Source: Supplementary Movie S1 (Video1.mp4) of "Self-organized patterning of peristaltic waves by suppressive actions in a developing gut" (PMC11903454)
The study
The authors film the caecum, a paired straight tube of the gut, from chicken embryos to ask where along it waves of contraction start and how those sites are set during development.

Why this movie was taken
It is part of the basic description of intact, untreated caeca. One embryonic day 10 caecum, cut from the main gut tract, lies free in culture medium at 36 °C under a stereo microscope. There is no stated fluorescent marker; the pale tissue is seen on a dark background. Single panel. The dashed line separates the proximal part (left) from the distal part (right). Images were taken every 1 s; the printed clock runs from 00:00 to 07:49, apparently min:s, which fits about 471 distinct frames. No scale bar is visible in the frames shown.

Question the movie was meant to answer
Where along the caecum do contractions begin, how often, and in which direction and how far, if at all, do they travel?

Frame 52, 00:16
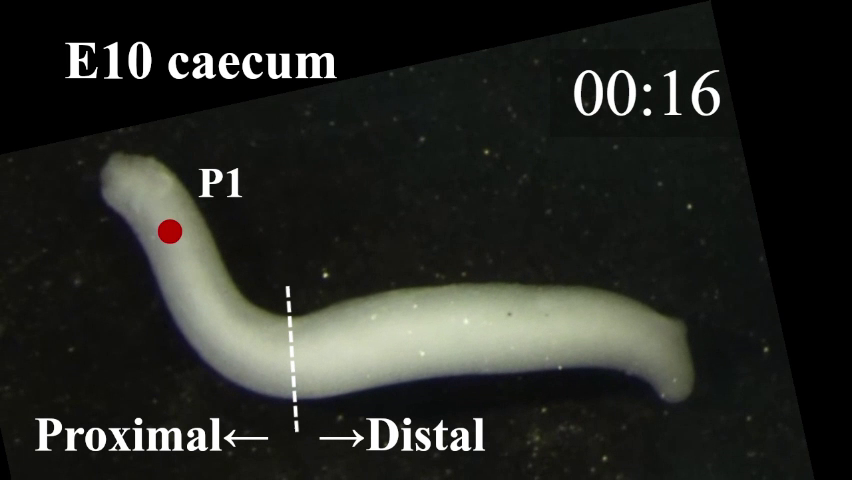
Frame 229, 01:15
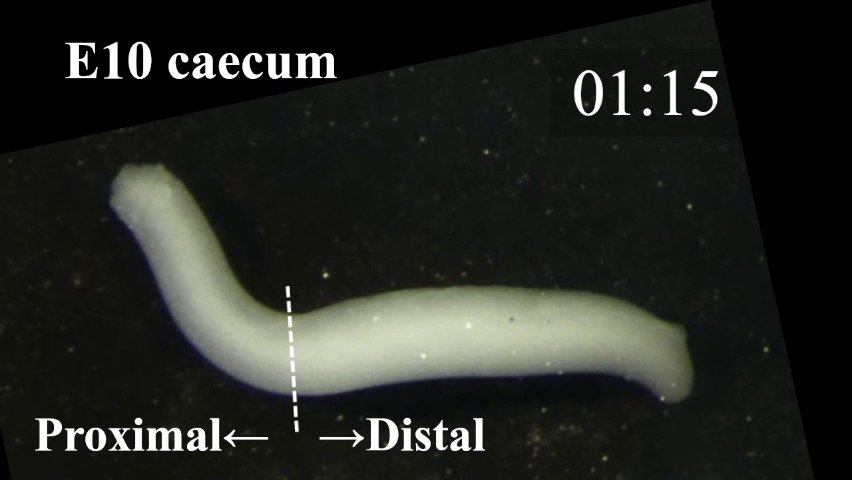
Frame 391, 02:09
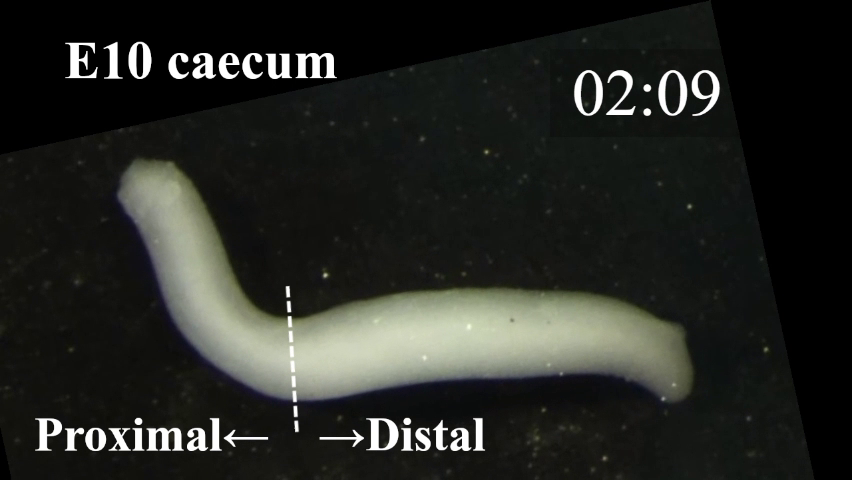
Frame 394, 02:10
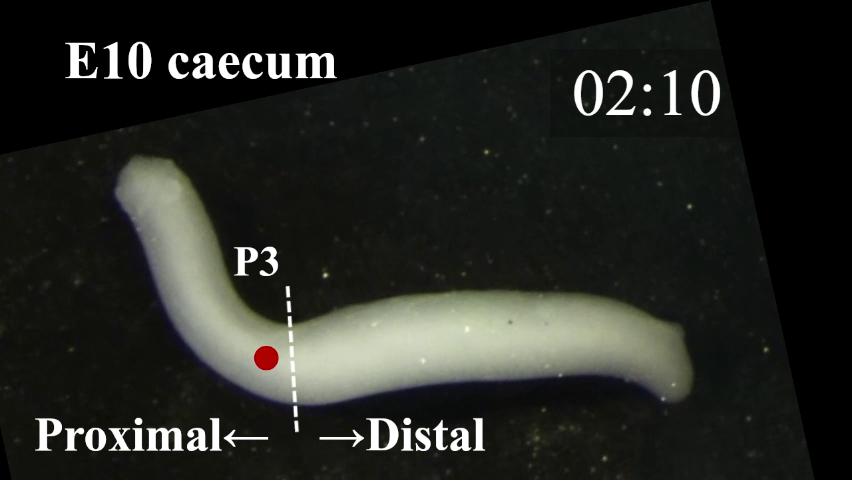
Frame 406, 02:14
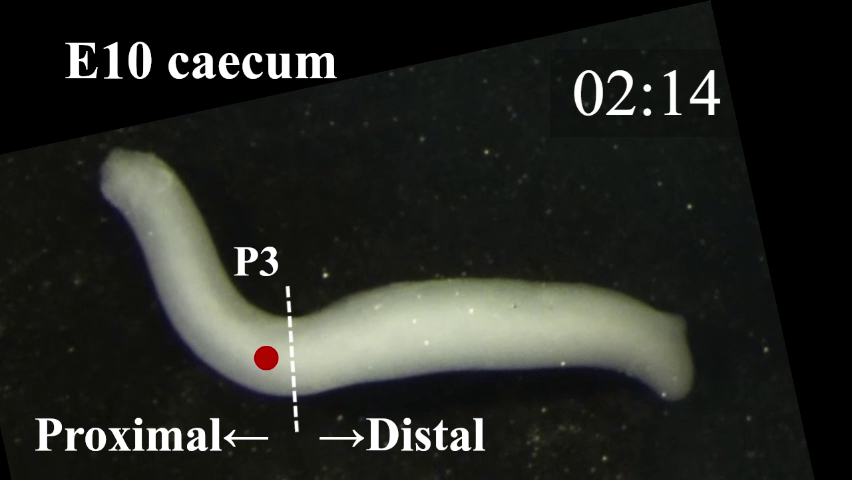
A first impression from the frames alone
One stretch of distal muscle stops waves from both sides without the waves meeting. Seen: tipward rings from P1, P2 and D2 halt near or just past the middle of the distal body (earlier ones stop sooner), while boundary-ward fronts from D4 and D5 stop at about 60-65%. The D2 front had stalled about half a minute before D5 came near, and the stretch between stayed wide, so the fronts did not collide and annihilate. Two rings were still strong (9-10%) when they stopped, which suggests abrupt failure and not gradual fading. Known: weak coupling or low excitability can block conduction in smooth muscle. Inference: this may be a zone that splits the caecum into two contracting territories with different conduction speeds, possibly a developmental border. It does not coincide with the authors' dashed line.

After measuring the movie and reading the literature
Gut waves from both ends stop mid-caecum
In one chick embryo caecum, all nine contraction fronts measured in its thicker half stopped without meeting another, six of them about two thirds of the way along; the authors already report waves dying near there, and in one older caecum waves crossed that stretch.

The caecum of an E10 chick embryo squeezes itself in travelling rings. The first reader proposed that one stretch of the distal half stops rings from both sides. I measured tube width along the midline at every second.

In this one caecum, 9 of 9 distal fronts stopped with no oncoming front. Six tipward rings ended at 33, 42, 42, 61, 63 and 63% of the way from dashed line to tip, and 5 of 6 lost a 9-10% squeeze within about 5% of that length. Three slower fronts coming the other way ended at 60, 69 and 67%. The D2 and D5 fronts stopped about half a minute apart, with the wall between them at noise.

The claim needs narrowing. Only 4 of 9 stops lie in the stated 50-65%; 6 of 9 lie at 60-69%. No part was permanently silent, since even the weakest point narrowed by nearly 3%. Tipward fronts run about five times faster than the distal ones, and the tube begins to taper at the late stops.

A fixed border shared by caeca is not supported. In the single E12 caecum, 3 of 5 uncollided tipward waves crossed the stretch and 2 stopped far earlier; both distal-end waves crossed it. In the E10 pair of Video5, the unstimulated caecum showed no failure there, and in the light-paced one two early waves died near D2 before later ones passed. These are another age and another preparation. With no second intact E10 movie, a zone peculiar to this stage or specimen stays open, and the fact that the near-born D2 wave stopped where the P1 and P2 waves had stopped favours it.

The cause is untested. My inference, at about 60%, is variable conduction failure in immature muscle. Refractoriness fits poorly, because the stretch had rested for over 150 s before the 5:32 wave stopped. Only shape is seen, so excitation might pass without shortening.

The authors knew the main fact. Their text, citing this movie, says many P1 waves 'vanished near D3' and that other waves ceased after two or three regions. Figure 3A plots ranges ending around D2-D3 from both sides, with some P1 waves reaching D5. What remains is detail in one caecum: the sharp stops, the absence of collision and the single stopping points.

One weak lead is that successive tipward rings reached further. An E12 wave and the second D4 front go against it, origins differed, and drift would look the same, so I rate it about one in eight.

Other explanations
1. Local border or weak-coupling zone, perhaps particular to this specimen or to E10 (about 22%). For: 6 of 9 stops at 60-69%, from both sides and from origins at different distances; a fivefold speed difference. Against: 3 of 9 stops at 33-42%; E12 waves cross; average counts in the paper fall gradually through D1-D5, roughly 25, 17, 11, 9, 7. Not tested in a second intact E10 caecum.

2. Refractory muscle left by an earlier wave (about 5%). Against: 60-67% had not contracted for over 150 s before the 5:32 wave stopped, and reach was longest after the shorter gaps. Likely only for the second P2 wave, which died near the dashed line just after the first had passed (not among the nine).

3. Load: fluid pushed tipward distends the wall ahead (about 6%). For: slight widening ahead of rings. Against: rings stop sharply at full strength. Pressure was not measured.

4. Collision (under 3%). Against: about 32 s between the D2 and D5 stops and no oncoming front for the others. A collision-like stop in Video2 at about 380 s shows that the method can reveal one.

5. Measurement artefact (under 2%). Stops agree within 6% at two thresholds; speckles moved under 4%.

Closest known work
Nearest: PMC11903454 (the source, opened). Same: waves vanish near D3; mean ranges from both sides plotted. Left as new: only single-wave detail in one caecum (sharp stops, no collision, fast and slow fronts, spread of stops).

PMC8874353 (opened, caecum section read). Same lab; kymographs of E8 and E12 caeca with bidirectional and one-way waves. Differs: no stopping zone in the passages read.

PMC5319669 (opened at caecum passages). First caecal motility at E9 with a complete circular muscle ring; the source cites it for early waves that vanish before the end. Differs: no stop positions in the passages seen. In cobalt it saw fast 'shadows' without wall contraction, so unseen excitation past a stop is conceivable.

PMC9465477 (opened). Model with spontaneous firing, refractory period and annihilation. Differs: its rules do not provide for uncollided stops in rested muscle.

PMC11458798 (opened at matched passages). Calcium waves in embryonic mouse gut need CaV1.2 and gap junctions. Differs: no spatial block in the passages seen.

PMC4740389 (not opened, abstract only). Coupling noise in a pacemaker network model.

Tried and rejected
- Permanently silent segment: rejected; every level from 54 to 73% narrowed by at least 2.5% in some wave.
- Collision: rejected for the nine stops by timing.
- Refractoriness as the main cause: rejected; see rivals.
- Sample drift: speckles moved under 4% of distal length.
- Automatic front tracking in Video5: failed. It returned x~533-535, the white D2 box edge, or lost the front at x~615-623; discarded, kymographs read by eye instead.
- E12 beyond about 65%: unreliable because the tip curls.
- Stop times printed in a check run up to several seconds late; kymograph times from a check are used. The 2.3% 'zone' value printed there for the second D4 front probably comes from the tail of the first.
- Lasting narrowing behind each wave is small (1-3%) and was not used as evidence.
- Searches on caecal conduction failure and use-dependent propagation gave nothing closer.

